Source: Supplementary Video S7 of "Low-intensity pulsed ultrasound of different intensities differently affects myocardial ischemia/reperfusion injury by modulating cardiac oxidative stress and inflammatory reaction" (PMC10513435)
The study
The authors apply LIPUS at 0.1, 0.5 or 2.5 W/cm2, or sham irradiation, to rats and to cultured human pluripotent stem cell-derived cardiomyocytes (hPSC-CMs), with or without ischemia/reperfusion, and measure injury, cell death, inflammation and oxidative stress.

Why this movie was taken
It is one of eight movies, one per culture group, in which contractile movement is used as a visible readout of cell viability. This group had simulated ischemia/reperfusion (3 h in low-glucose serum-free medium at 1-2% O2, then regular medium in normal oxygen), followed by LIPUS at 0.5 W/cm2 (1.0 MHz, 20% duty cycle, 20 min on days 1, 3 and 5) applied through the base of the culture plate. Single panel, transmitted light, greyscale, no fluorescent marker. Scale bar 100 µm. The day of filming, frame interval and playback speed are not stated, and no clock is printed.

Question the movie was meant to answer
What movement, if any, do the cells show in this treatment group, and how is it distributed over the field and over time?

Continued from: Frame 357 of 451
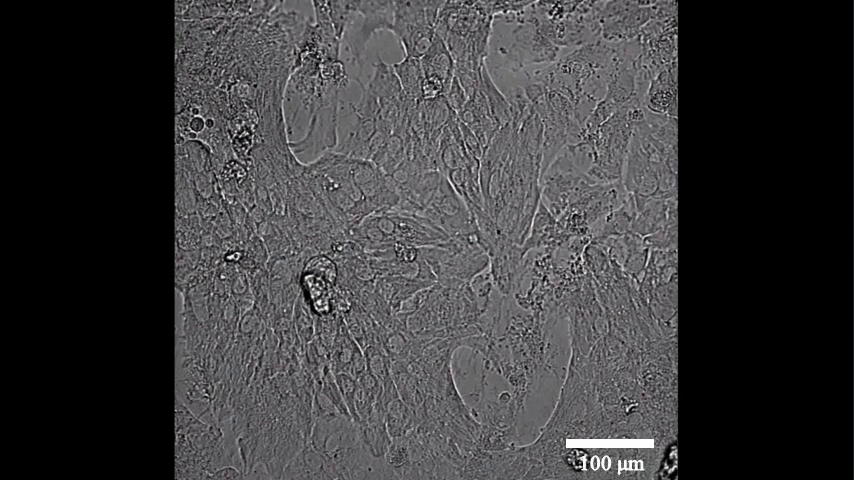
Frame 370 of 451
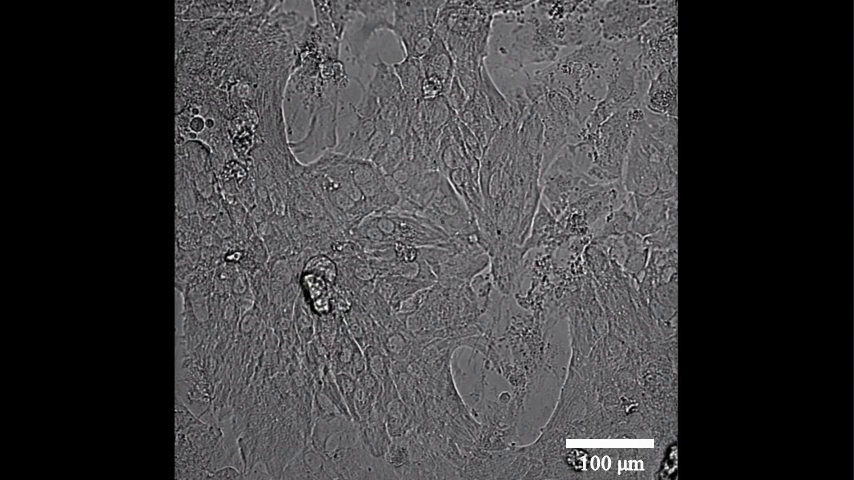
The pacemaker fires a ninth time, at the early edge of the expected window. The tissue is at rest at frame 357, and from 358 the small bright body is already smeared by movement. This onset follows the eighth by about 40 frames, so the slightly longer previous interval was not the start of slowing. The mean over nine onsets remains about 41 frames.

At 361 the bright body has moved 4 to 5 µm toward the refractile cluster, whose lower lobes spread. Both are still displaced at 363, in an image the movie repeats to 366, and are nearly back by 368 and at rest by 370.

This similar amplitude suggests that the calcium stores have refilled and that ATP still supports cross-bridge cycling and calcium reuptake. Beyond the central bridges the fan of elongated cells moves about 2 µm and is already back by 363, while the near side is still shortened. Its briefer movement could mean a shorter contraction there or stronger recoil from its attachments. The granular patch beside it and the upper far side of the sheet stay still.

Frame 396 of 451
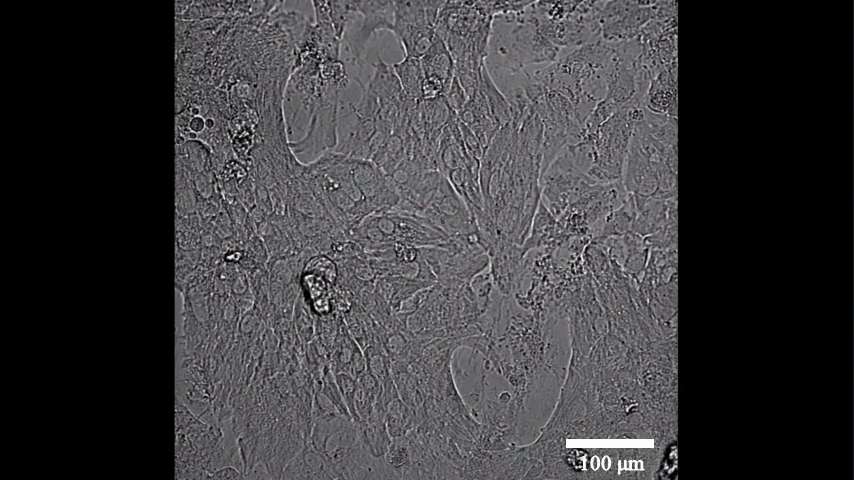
The sheet rests after its ninth twitch, with the pacemaker between beats. The small round body beside the refractile cluster's upper lobe is already back in place at frame 370, and the gap rim, the small bright body and the cluster hold their relaxed positions to frame 396. A twitch of the usual six to thirteen frames would have shown, so an extra beat is unlikely.

The ninth onset fell at frame 358 and intervals have run from about 39 to 45 frames, so the tenth is due around frames 397 to 403 and this silence is expected. Nine beats have left no visible residual shortening, which suggests that calcium removal still keeps pace with release. The fan beyond the central bridges rests as well, having moved with each of the nine beats, and shows no activity of its own. The upper far side of the sheet has moved in none of them, so whether its cells are alive but non-contractile, or injured, remains unresolved.

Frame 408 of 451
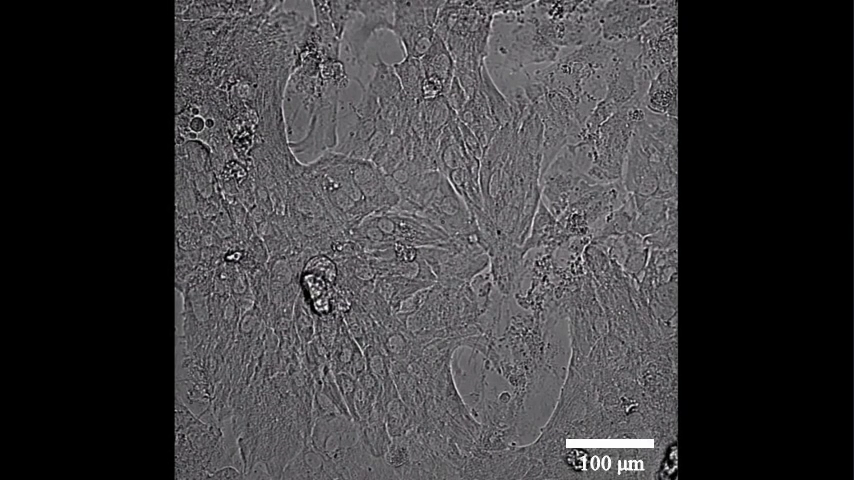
The pacemaker fires a tenth time, inside the expected window. The tissue is at rest at frame 398 and strongly shortened by 400; onset at 399 follows the ninth by about 41 frames. Ten onsets still average about 41 frames apart, with no net slowing across these beats.

The twitch is asymmetric. The small bright body moves about 4.5 µm toward the refractile cluster within two frames, and the cluster's lower lobes spread. Both stay displaced through 404, though the body already starts back, then ease at 406 and are almost at rest by 408. Abrupt calcium release and slower reuptake and cross-bridge detachment would produce this shape. The roughly nine-frame duration sits within the earlier range, and the undiminished excursion suggests that force is not fading.

Beyond the central bridges the fan of elongated cells moves about 2 µm, peaking at 400 to 401 and relaxing before the near side does. About half of the field shifts by more than 1 µm in this beat, so the contraction is widespread, with still areas at the gaps, the granular patch and the upper far side.

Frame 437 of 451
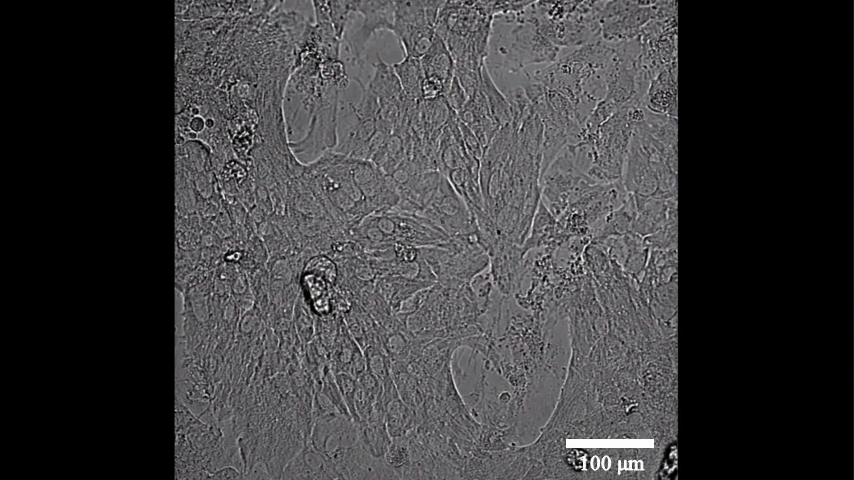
The sheet rests through this interval, with its pacemaker between the tenth and eleventh beats. The refractile cluster, the small bright body and the rim of the upper cell-poor gap keep their relaxed positions from frame 408 to 437. A twitch of the usual six to thirteen frames would have shown, so an extra beat is unlikely. The tenth onset fell at frame 399 and intervals have run from about 39 to 45 frames, so the eleventh is due around frames 438 to 444 and this silence is expected.

Resting length is unchanged after ten beats, which suggests that calcium clearance and ATP supply still allow full relaxation. Beyond the central bridges, the fan of elongated cells also holds its shape, with no independent twitch, so it is active only when the near side is. The granular tissue beside it has stayed almost still in the beats as well as in the pauses. Those cells could be uncoupled, non-muscle, injured or contracting too weakly to see.

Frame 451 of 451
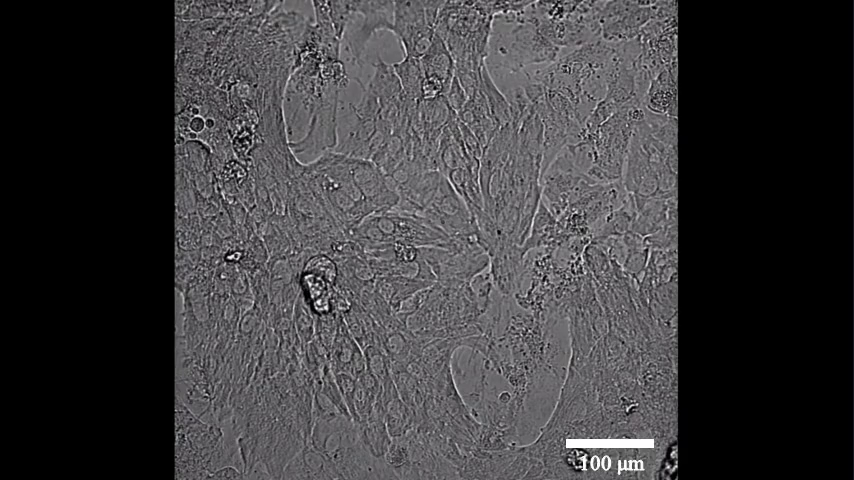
The pacemaker fires an eleventh time and the same tissue contracts again. The sheet is at rest at frame 437 and fully shortened at 438, about 39 frames after the tenth onset, so this beat comes marginally early. The small bright body moves 4 to 5 µm toward the refractile cluster, whose lower lobes spread. Both hold through 446, ease at 449 and are nearly at rest by 451. This twitch spans about 13 frames, among the longest, but its first image is repeated for four frames, so slower calcium removal need not be involved.

Eleven beats average about 41 frames apart, with no sustained slowing, fading excursion or contracture. The contracting cardiomyocytes therefore keep their excitability, calcium cycling and energy supply. Beyond the central bridges the fan of elongated cells moves about 2 µm, as it has done to varying degrees in every beat, so living, coupled muscle is probably present on both sides. The upper far side of the sheet and the granular patch have not visibly contracted, and their viability is unresolved. Without a known frame interval, the rate cannot be given in beats per minute, and this culture alone cannot show whether ultrasound preserved the beating.

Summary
Cardiomyocytes in this sheet beat without a nerve supply. In such cultures generally, spontaneous depolarisation triggers calcium release and sarcomere shortening, junctions spread the impulse and the pull, and calcium reuptake allows relaxation. Here the sheet twitched eleven times, with onsets at frames 27, 67, 108, 151, 193, 234, 273, 318, 358, 399 and 438, averaging about 41 frames apart (range 39–45). Each twitch rose within a few frames and released more slowly, lasting about 6–13 frames. About half of the field shifted by more than 1 µm in every beat. Movement was largest in the dense tissue beside the upper cell-poor gap (5–6 µm), in the refractile cluster (about 5 µm) and in the small bright body (about 4 µm, toward the cluster). The fan of elongated cells beyond the central bridges moved about 1–2 µm in the same beats. The gaps, the granular patch and the upper far side stayed still. The tissue returned to the same resting length each time, so calcium clearance and ATP supply probably kept pace. I saw no fading, sustained slowing, contracture or extra beats of the sheet.

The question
The cells show rhythmic, repeated contraction, separated by longer rests, spread over much of the field but uneven in strength. Frames 67–78, 108–118, 273–288, 399–408 and 438–451 show the cycle best; frames 243–271 show a pause. All moving areas start within a few frames of each other and rest together, which fits one pacemaker driving coupled cells. Passive pull can look active, so the exact share of contracting cells is uncertain. The movie answers the question clearly for presence, timing in frames and overall distribution of movement. Beats per minute cannot be given. The companion movies of the normoxic sham and ischemia/reperfusion sham cultures also beat rhythmically, about every 34 and 22 frames. The injured sham field moved over a smaller area (roughly a tenth above 1 µm, against about half here). With one field per group and uncertain frame timing, this does not show that ultrasound preserved beating, and stillness does not prove cell death.

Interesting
1. Beating crosses the central bridges. The fan beyond them moves with all eleven beats, away from the bridges and toward tissue at the far edge, so it probably shortens actively and is not just pulled. Confidence is high for the movement and moderate for its cause. Voltage or calcium imaging would show whether the impulse passes through the bridges or around the gaps; troponin T, connexin 43 and viability staining would explain the still areas.

2. The fan usually relaxes up to a few frames before the near side, and different areas follow different paths during one beat. Similar monolayers on rigid plastic or glass show such multiphasic contraction despite identical action potentials (PMC9299844), so uneven adhesion could explain it. Confidence is moderate, because the movie repeats images within beats. Time-stamped high-speed imaging on rigid and soft substrates could test this.

3. Apparent twitch duration varies from about 6 to 13 frames while cluster excursion stays near 5 µm. Repeated images at the start or end of several beats probably account for much of this, so it is weak evidence for variable calcium reuptake. A calcium indicator recorded at a known frame rate would settle it.

